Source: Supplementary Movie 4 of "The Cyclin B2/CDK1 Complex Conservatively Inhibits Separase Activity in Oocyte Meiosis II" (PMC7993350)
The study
The authors inject mRNAs into metaphase II oocytes from wild-type ICR mice, activate them parthenogenetically with strontium chloride in calcium-free CZB medium, and test what cyclin B2 does in the second meiotic division.

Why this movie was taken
It is the experimental oocyte, co-injected about 2 h before activation with mRNAs for Δ50cyclin B2-Venus (a non-degradable cyclin B2 lacking its N-terminal 50 amino acids) and mCherry-H2B. A separate movie shows a control with mCherry-H2B only. Panels, left to right: green, taken to be Δ50cyclin B2-Venus; orange, taken to be mCherry-H2B marking chromosomes; transmitted light; merge. Live confocal imaging; stacks of 30 planes 2 µm apart were acquired, but how they are displayed is not stated. The printed clock runs from 0 to about 4 h 36 min over 74 frames (about 3.8 min apart on average). Scale bar 20 µm.

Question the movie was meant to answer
What do the chromosomes do after parthenogenetic activation in an oocyte expressing non-degradable cyclin B2?

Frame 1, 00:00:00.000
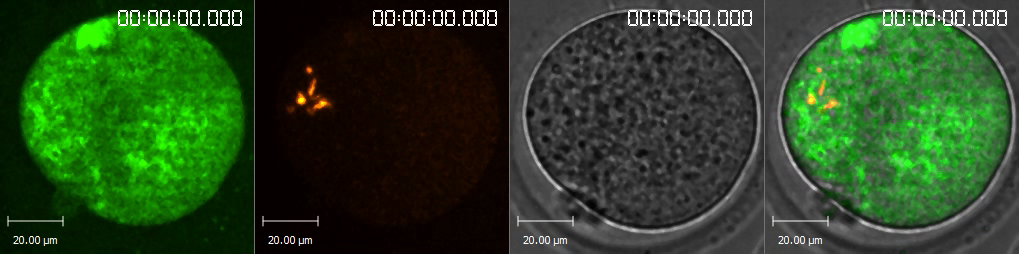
This is a mouse egg that has reached metaphase of meiosis II and has probably already met strontium, yet its chromosomes are still condensed. From other work, Emi2 maintains the metaphase II arrest by restraining the APC/C, so cyclin B–CDK1 stays active and securin helps keep separase in check (PMC1794241, PMC12436617). Strontium stands in for sperm by triggering calcium signals that lead to Emi2 destruction. The APC/C then tags cyclin B and securin, sister chromatids separate, a second polar body is shed and a pronucleus forms. In the H2B-only control, filmed on a matching clock, two chromosome sets are already about 10 µm apart at clock zero. Here the egg translates a cyclin B2 lacking its first 50 residues, which should include the destruction box, so it should survive APC/C activation. The experiment asks which steps still happen if cyclin B2 persists.

At clock zero Δ50cyclin B2-Venus already fills the mottled cytoplasm, so the injected mRNA has been translated. H2B marks several compact, separate chromatin bodies near the cortex, with no rounded nucleus, consistent with an M-phase state. They do not form a tidy plate; the spindle may be tilted, or chromosome alignment may already be disturbed, and without a spindle marker I can't tell. The intense Venus patch at the nearby cortex is away from the chromatin and unexplained, possibly an aggregate or a polar body overlying the egg.

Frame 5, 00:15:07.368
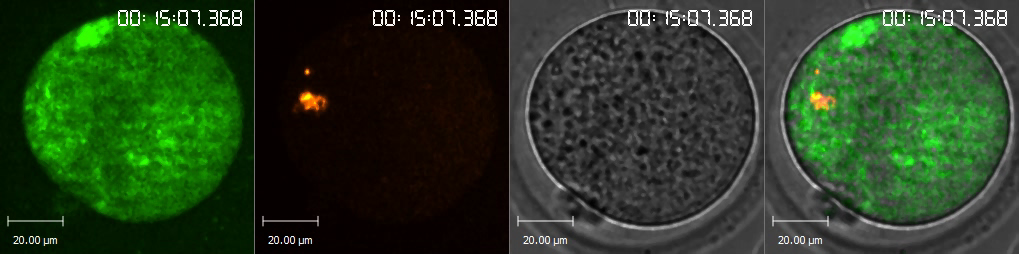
The egg gathers its scattered chromosomes into one compact cluster near the cortex, with no sign of two sets moving apart. The separate H2B bodies draw in over the first 7 to 8 minutes, merge into a ragged mass, then only tighten slightly. One small body stays about 11 µm from the cluster and hardly moves, and a fainter one sits on the cortical side. Movement this quick over a few micrometres would fit spindle microtubules and motors pulling chromosomes toward a common plane, so the disorder at clock zero was probably at least partly temporary. A turning spindle, simple clumping, or an early separation that collapsed before it could finish could look similar. The outlier may be a chromosome that has not been captured, or chromatin that is not on the spindle at all.

Δ50cyclin B2-Venus remains throughout the cytoplasm, only slightly dimmer, as expected for a protein that escapes the APC/C. The chromatin is still condensed, consistent with CDK1 remaining active. The H2B-only control, on a matching clock, is pulling its two chromosome sets apart during these same minutes, so anaphase should already be due here. Its absence is a first hint of a block, although one egg could simply be late.

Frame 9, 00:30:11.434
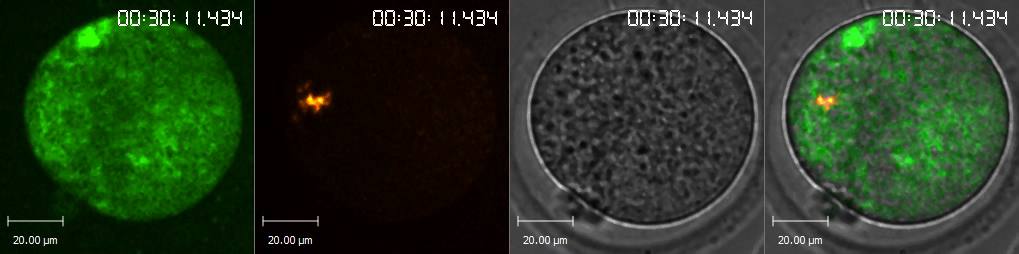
The egg keeps its chromosomes condensed, but the cluster is no longer simply tightening, and its outlying chromosome is probably moving in to join it. Between about 15 and 30 minutes that H2B body closes from roughly 11 to 7 µm from the cluster, dims, and becomes a pair of faint spots beside the cluster's cortical side. That would fit a chromosome being pulled toward the others, while its dimming suggests it also changes depth. Between about 19 and 26 minutes the main H2B mass loosens into lobes and its bright part shifts about 2 µm away from the cortex. This could be the start of anaphase seen obliquely, with some chromatids lying at another depth. A turning spindle, or chromosomes slipping out of alignment, would look much the same, and I can't yet make out two matching sets. A second, very faint H2B body lies on the opposite side, nearly 10 µm away.

Δ50cyclin B2-Venus persists with some dimming, which the field outside the egg shares, and the egg shows no furrow or polar body bulge. Sister separation would not contradict stable cyclin: in other systems, APC/C can still destroy securin and free separase while non-degradable cyclin B holds CDK1 active and blocks later exit steps.

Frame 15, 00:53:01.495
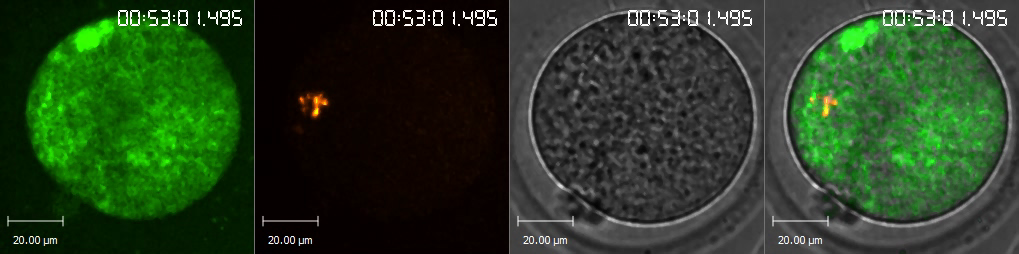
The egg keeps rearranging its condensed chromosomes without separating them into two equal sets. The H2B cluster loosens into small, dim pieces by about 38 to 42 minutes, then becomes a brighter, branched group by 49 to 53 minutes, still in the same place beneath the cortex and roughly 10 µm across. From about 45 minutes a row of small bodies lies on its cortical side, about 5 µm from the main group, far less chromatin than a matching set would carry. My suggestion that anaphase might have begun around 26 minutes now looks weaker, because separating chromatids should have moved clearly apart by now, unless they lie one above the other in depth. Chromosomes shuffling on a spindle that cannot yet hold a plate would fit better, though a turning spindle remains possible. A faint H2B body on the far side drifts out to about 10 µm.

Δ50cyclin B2-Venus dips until about 42 minutes, then brightens, but the field outside the egg dims and brightens at the same times, and H2B follows. This is an imaging cycle, not evidence of destruction or new synthesis, so there is simply no sustained loss of cyclin. With no furrow, polar body or nucleus, the egg still looks to be in M phase, probably with CDK1 active.

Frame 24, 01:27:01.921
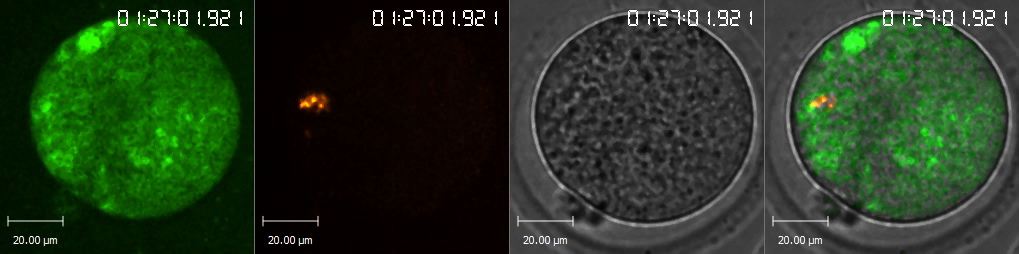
The egg now draws its chromosomes into a plate-like bar without separating them. At about 57 minutes a thin cortical row of H2B still lies 5 to 6 µm from the larger group, but the two join rather than part, and by 64 minutes the chromosomes form a bar roughly 10 µm long that holds until at least 1 h 23, becoming only slightly lumpier by 1 h 27. This weakens my suggestion that the spindle cannot hold a plate. The bar points inward from the nearby cortex, as an edge-on plate would if the spindle lay parallel to the surface, the usual arrangement in mouse metaphase II eggs (PMC8448345). A faint H2B body stays 11 to 12 µm to one side, perhaps an unaligned chromosome near a spindle pole. It is not the first outlier, which closed in from the opposite side; it is the fainter body that drifted out earlier.

Δ50cyclin B2-Venus brightens modestly until about 1 h 15, then dims, but remains throughout the cytoplasm. The field outside the egg rises and falls with it, so I wouldn't read this as synthesis or destruction. The H2B-only control has pushed out a second polar body by now, whereas this egg's aligned, condensed chromosomes, with no furrow or nucleus, fit a metaphase-like state with CDK1 probably still active and sister cohesion perhaps intact.

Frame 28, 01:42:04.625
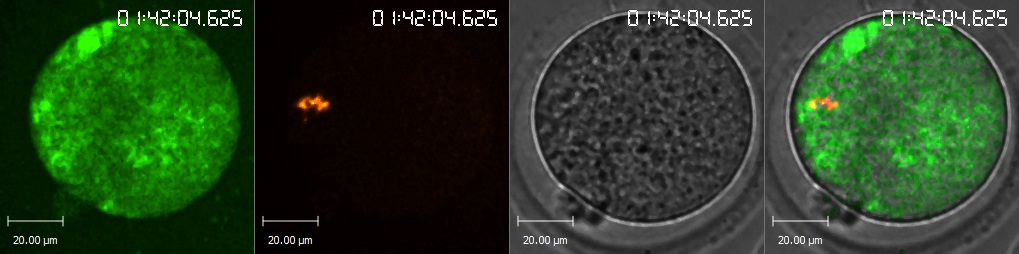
The egg is still holding its chromosomes in a metaphase-like plate, and it may be bringing in the last straggler. The H2B bar keeps its length and place, straightening into a neat row of condensed bodies at about 1 h 34 to 1 h 38 and then becoming slightly jagged, with no second set moving away. The faint outlying body stays roughly 11 to 13 µm from the bar until 1 h 38, then a dim spot appears at about half that distance by 1 h 42. If this is the same body, the jump of about 5 µm in under four minutes would fit a chromosome near a spindle pole being carried toward the plate by microtubule motors. The spot is equally bright before and after the jump, which supports this, though a change of depth could mimic it.

Δ50cyclin B2-Venus dips at 1 h 31 and then brightens modestly, in step with the field outside the egg, so imaging rather than turnover explains the change. With no furrow or nucleus, the egg probably still has active CDK1.

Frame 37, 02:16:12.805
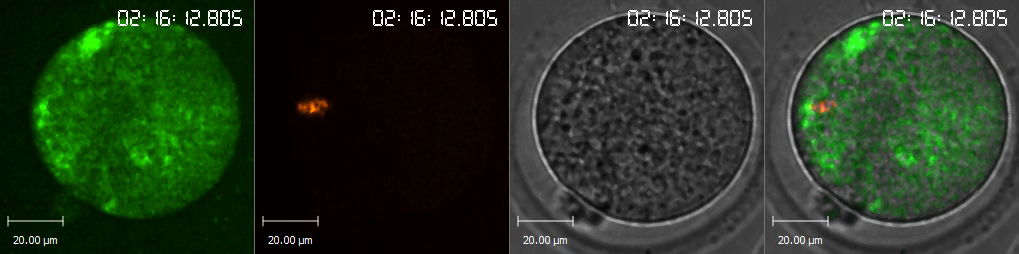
The egg is still holding its chromosomes in a metaphase-like plate, and it now probably includes the last straggler. The faint H2B body beside the bar becomes a short arm of the plate at 1 h 46 and is no longer distinct by 1 h 53, which supports its capture, though loss in depth remains possible. The bar then keeps its place and a length of roughly 10 to 13 µm, becoming only slightly thicker and less crisp by 2 h 16.

On a matching clock, the H2B-only control has already parted its sisters, shed a second polar body and, from about 2 h, begun to swell its chromatin into a pronucleus. A mere wait for anaphase is therefore unlikely. Persistent cyclin B2–CDK1 could be restraining separase; in mouse metaphase II eggs, cyclin B1 can do this even without securin (PMC12436617). However, failed calcium signalling in this one egg, leaving Emi2 and securin intact, would look the same.

Δ50cyclin B2-Venus remains throughout the cytoplasm. It dims late alongside H2B and the field outside the egg, pointing to imaging rather than selective destruction. The egg forms no furrow, polar body or nucleus.

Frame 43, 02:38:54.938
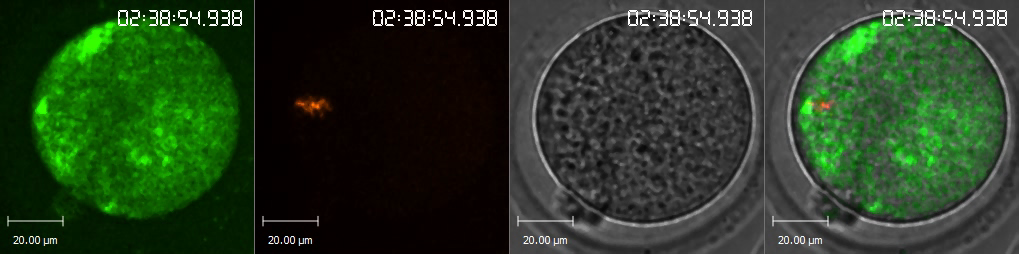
The egg is still holding its chromosomes in a metaphase-like plate, and only the plate's outline changes. The H2B bar stays beneath the same stretch of cortex, a little over 10 µm long, and its edges become more jagged from about 2 h 31. Individual chromosomes are probably shifting slightly as microtubules pull on them. Nothing leaves the bar as a second set. Sisters that had lost cohesion would be expected to drift apart and scatter over this time, so the lasting plate suggests that cohesion is largely intact and separase is still restrained.

Δ50cyclin B2-Venus stays dim until about 2 h 27, then brightens modestly. H2B and the field outside the egg brighten at the same step, so this gives no evidence of new translation, only that the protein persists. The egg forms no furrow or polar body bulge. The missing nucleus is now informative too, because the H2B-only control already holds a round, growing pronucleus at this clock time.

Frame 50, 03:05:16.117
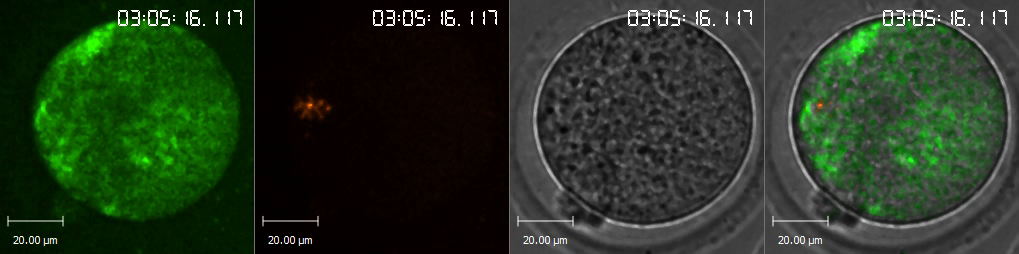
The egg's metaphase-like plate loosens, and as it does, two faint H2B bodies leave its opposite faces. They appear beside the bar at about 2 h 43 to 2 h 46, move out at roughly half a micrometre per minute, and by 2 h 54 lie 8 to 10 µm on either side, about 18 µm apart. Both are still there at 3 h 05. They could be the sisters of one chromosome pulled toward opposite spindle poles, since together they carry about as much H2B, relative to the main group, as the earlier straggler did. Two unaligned chromosomes, or chromatin shifting in depth, could look similar.

The rest stays together. The H2B bar opens into separate spots by 2 h 58, and by 3 h 05 dim arms surround a brighter centre. The group keeps its length and place but becomes wider, as a plate would if the spindle turned toward face-on; slipping chromosomes or weakening cohesion could look similar. My inference that cohesion is intact is therefore less secure, although this is not a normal anaphase.

Δ50cyclin B2-Venus dims after about 2 h 46 but remains plentiful, and the field outside the egg dims too, so it is not clear evidence of destruction. Condensed chromosomes, with no furrow or nucleus, still fit M phase with CDK1 probably active.

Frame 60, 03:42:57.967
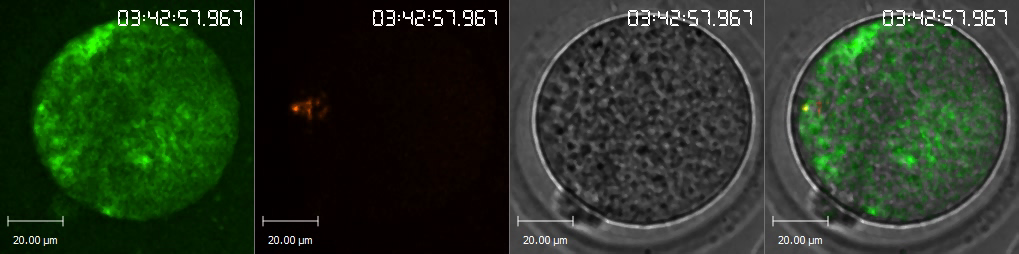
The egg keeps its chromosomes condensed, but the group becomes lopsided. The H2B cluster stays open and spread until about 3 h 16. By 3 h 31 a bright, compact body sits at its cortical end, with jagged arms trailing inward, and this arrangement holds to 3 h 43. Some chromosomes have probably bunched close to the membrane, as they might if the plate were slipping or cohesion failing. A tilting spindle that stacks chromosomes along the line of sight could look similar. Fainter chromatin bridges the gap between the bright end and the rest, so I can't call this anaphase. The two faint bodies either side of the group come and go but are visible again from about 3 h 24 to 3 h 39, still 7 to 9 µm out. That would fit one separated pair parked near the poles while the remaining chromosomes stay together.

Δ50cyclin B2-Venus dims until about 3 h 16, recovers by 3 h 24 and then dips slightly; the field outside the egg and H2B largely follow, so imaging contributes and the protein clearly persists. A Venus spot overlaps the cortical H2B body, but a similar spot was already there, so this does not show binding. With still no furrow, polar body bulge or pronucleus, a lasting M-phase state becomes more likely.

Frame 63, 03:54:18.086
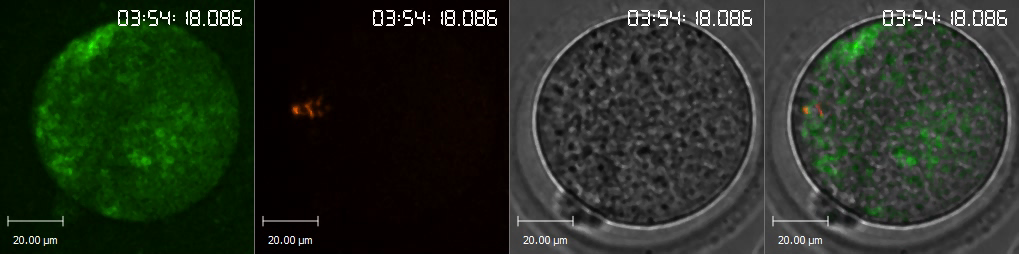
The egg keeps its chromosomes condensed in the same lopsided group beneath the cortex, and the two parts do not move apart. The compact H2B body at the cortical end dims and softens at 3 h 46 to 3 h 50, then sharpens again by 3 h 54, with the branched chromatin still just inward of it. The arrangement has now lasted about 23 minutes without the gap widening. Anaphase usually moves sisters well apart in that time, so a tilted or disordered plate fits better, although a few separated chromatids could still be hidden within the group. The two faint bodies on either side, at about 7 and 8.5 µm in the 3 h 50 frame, have not drawn others after them.

Δ50cyclin B2-Venus dims steadily through the cytoplasm and at the cortical patch. The field outside the egg dims over the same frames, so imaging explains at least part of this; bleaching could contribute, and slow turnover is not excluded. The Venus spot over the cortical chromosome fades even relative to the cytoplasm while H2B stays, which gives no support for stable binding there. Plenty of Venus remains, and without a furrow or pronucleus the egg is probably still in M phase.

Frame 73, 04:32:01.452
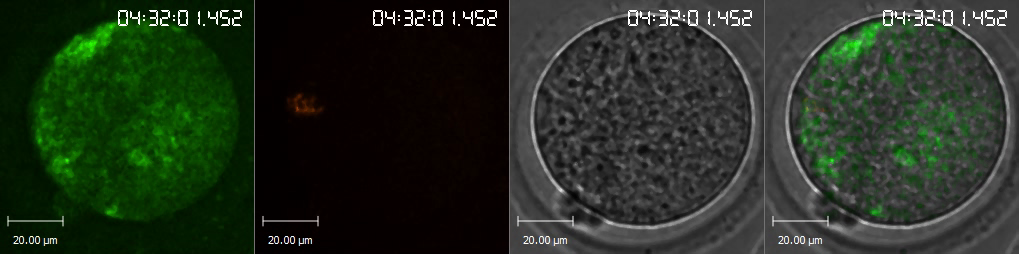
The egg gathers its lopsided chromosomes back into a single condensed group beneath the same cortex, so the uneven arrangement did not lead to anaphase. The compact H2B body at the cortical end no longer stands apart by 4 h 02. From then to 4 h 32 the chromatin stays one granular cluster, about 10 µm long, with no second set moving away. That fits a tilting or rearranging plate better than separated sisters, although the bright body may simply have changed depth. The two faint side bodies can no longer be made out after about 4 h 06; with H2B so dim, I can't say whether they rejoined the group. The cluster neither swells nor rounds up, so the dimming is not clearly decondensation.

Δ50cyclin B2-Venus brightens a little after 4 h 02, in step with the field outside the egg. Allowing for that cycle, Venus has fallen by roughly 60% and H2B by a similar share since the start, as bleaching would do, so slow turnover is neither shown nor excluded. Without a furrow, new polar body or pronucleus after four and a half hours, the egg most likely remains in M phase, with persistent cyclin B2–CDK1 probably blocking exit. The H2B-only control divided and formed a pronucleus on a matching clock, so strontium can work under these conditions; failed activation of this one egg is less likely but not ruled out.

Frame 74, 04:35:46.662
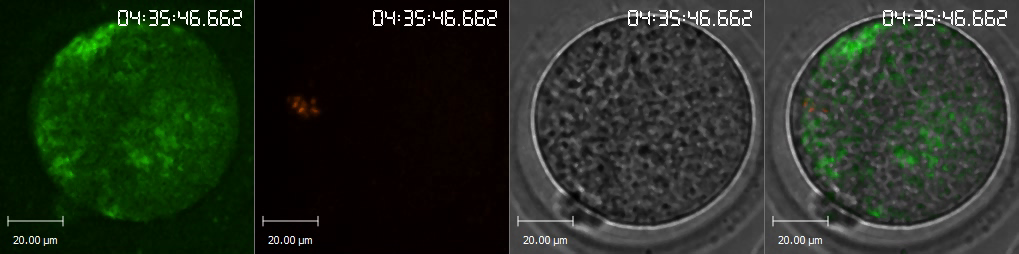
The egg ends the movie with its chromosomes still condensed in one group beneath the same cortex. In this last step of under four minutes, the H2B cluster only changes from a ragged band into several distinct small spots over about the same 10 µm, as chromosomes would if they shifted slightly on a spindle or came into better focus. Separate, compact bodies argue against the chromatin decondensing into a pronucleus, so H2B's earlier dimming was probably not the start of M-phase exit.

Δ50cyclin B2-Venus dims slightly but remains throughout the cytoplasm, a change no larger than earlier fluctuations. Over the whole movie, the egg shows no clear anaphase, furrow or new polar body, while the H2B-only control completes all three and forms a pronucleus. This fits stable cyclin B2 keeping CDK1 active and, since the main group never visibly parts, probably separase largely restrained too. The two faint bodies that moved to opposite sides of the plate leave room for at least one pair of sisters having separated. CDK1 and separase activity were not measured, and hidden loss of cohesion within the cluster remains possible.

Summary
A metaphase II egg stays arrested because cyclin B–CDK1 remains active and separase is restrained. From other work, either securin or cyclin B1–CDK1 can do the restraining (PMC12436617). Strontium-induced calcium signals release the APC/C to destroy both cyclin B and securin, allowing anaphase, polar body extrusion and pronucleus formation. This egg carries Δ50cyclin B2-Venus, which should escape that destruction.

The egg starts with scattered, condensed chromosomes near the cortex and gathers them within about 15 minutes. They loosen and regroup until 53 minutes, then form a plate-like bar by about 1 h 04 that takes in a last straggler near 1 h 42 and lasts until about 2 h 54. From about 2 h 43 two faint H2B bodies leave its opposite faces and stop 8 to 10 µm out. The bar opens by 2 h 58 and is lopsided from about 3 h 31 to 3 h 54. From 4 h 02 the chromosomes form one cluster again, still condensed at 4 h 36. Venus remains throughout the cytoplasm but falls by roughly 60%, alongside H2B; its shorter rises and dips are shared by the field outside the egg, so they are imaging, not synthesis or destruction. The egg shows no clear anaphase, furrow, new polar body or pronucleus, so it most likely stays in M phase.

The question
The chromosomes rearrange but stay condensed, and they never separate into two full sets. The H2B-only control, on a matching clock, is already in anaphase at 0:00, has a second polar body at about one hour and a growing pronucleus from about two hours. The contrast answers the question for these two eggs: with Δ50cyclin B2, normal exit does not happen. The scattered start (0:00), plate (2:16), lopsided group (3:43) and separate condensed bodies in one cluster (4:36) are the main evidence. Stable cyclin B2–CDK1 blocking exit, with separase largely restrained, fits. Failed activation of this one egg is less likely but not excluded, and CDK1, separase and sister cohesion were not measured.

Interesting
Two faint H2B bodies move to opposite sides of the plate at 2:43 to 2:54 and stay about 16 to 18 µm apart, visible on and off until about 4 h. They may be the sisters of one chromosome that lost cohesion during the long hold, or two unaligned chromosomes. I am confident that they are there, not what they are. Kinetochore labelling in 3D and chromosome spreads would tell.

The egg holds a plate for almost two hours, then loosens it. Prolonged arrest might weaken cohesion or spindle attachments, or the spindle may simply have turned. I am confident the arrangement changes, but not why. Labelling tubulin and kinetochores in 3D would separate these.

The intense Venus patch, compact at 0:00, spreads along the cortex by 3:43. An aggregate might be dispersing, or cyclin B2 might be held in a cortical domain. The spread is fairly clear, its meaning unknown. Venus alone, a membrane marker and photobleaching recovery would test this.

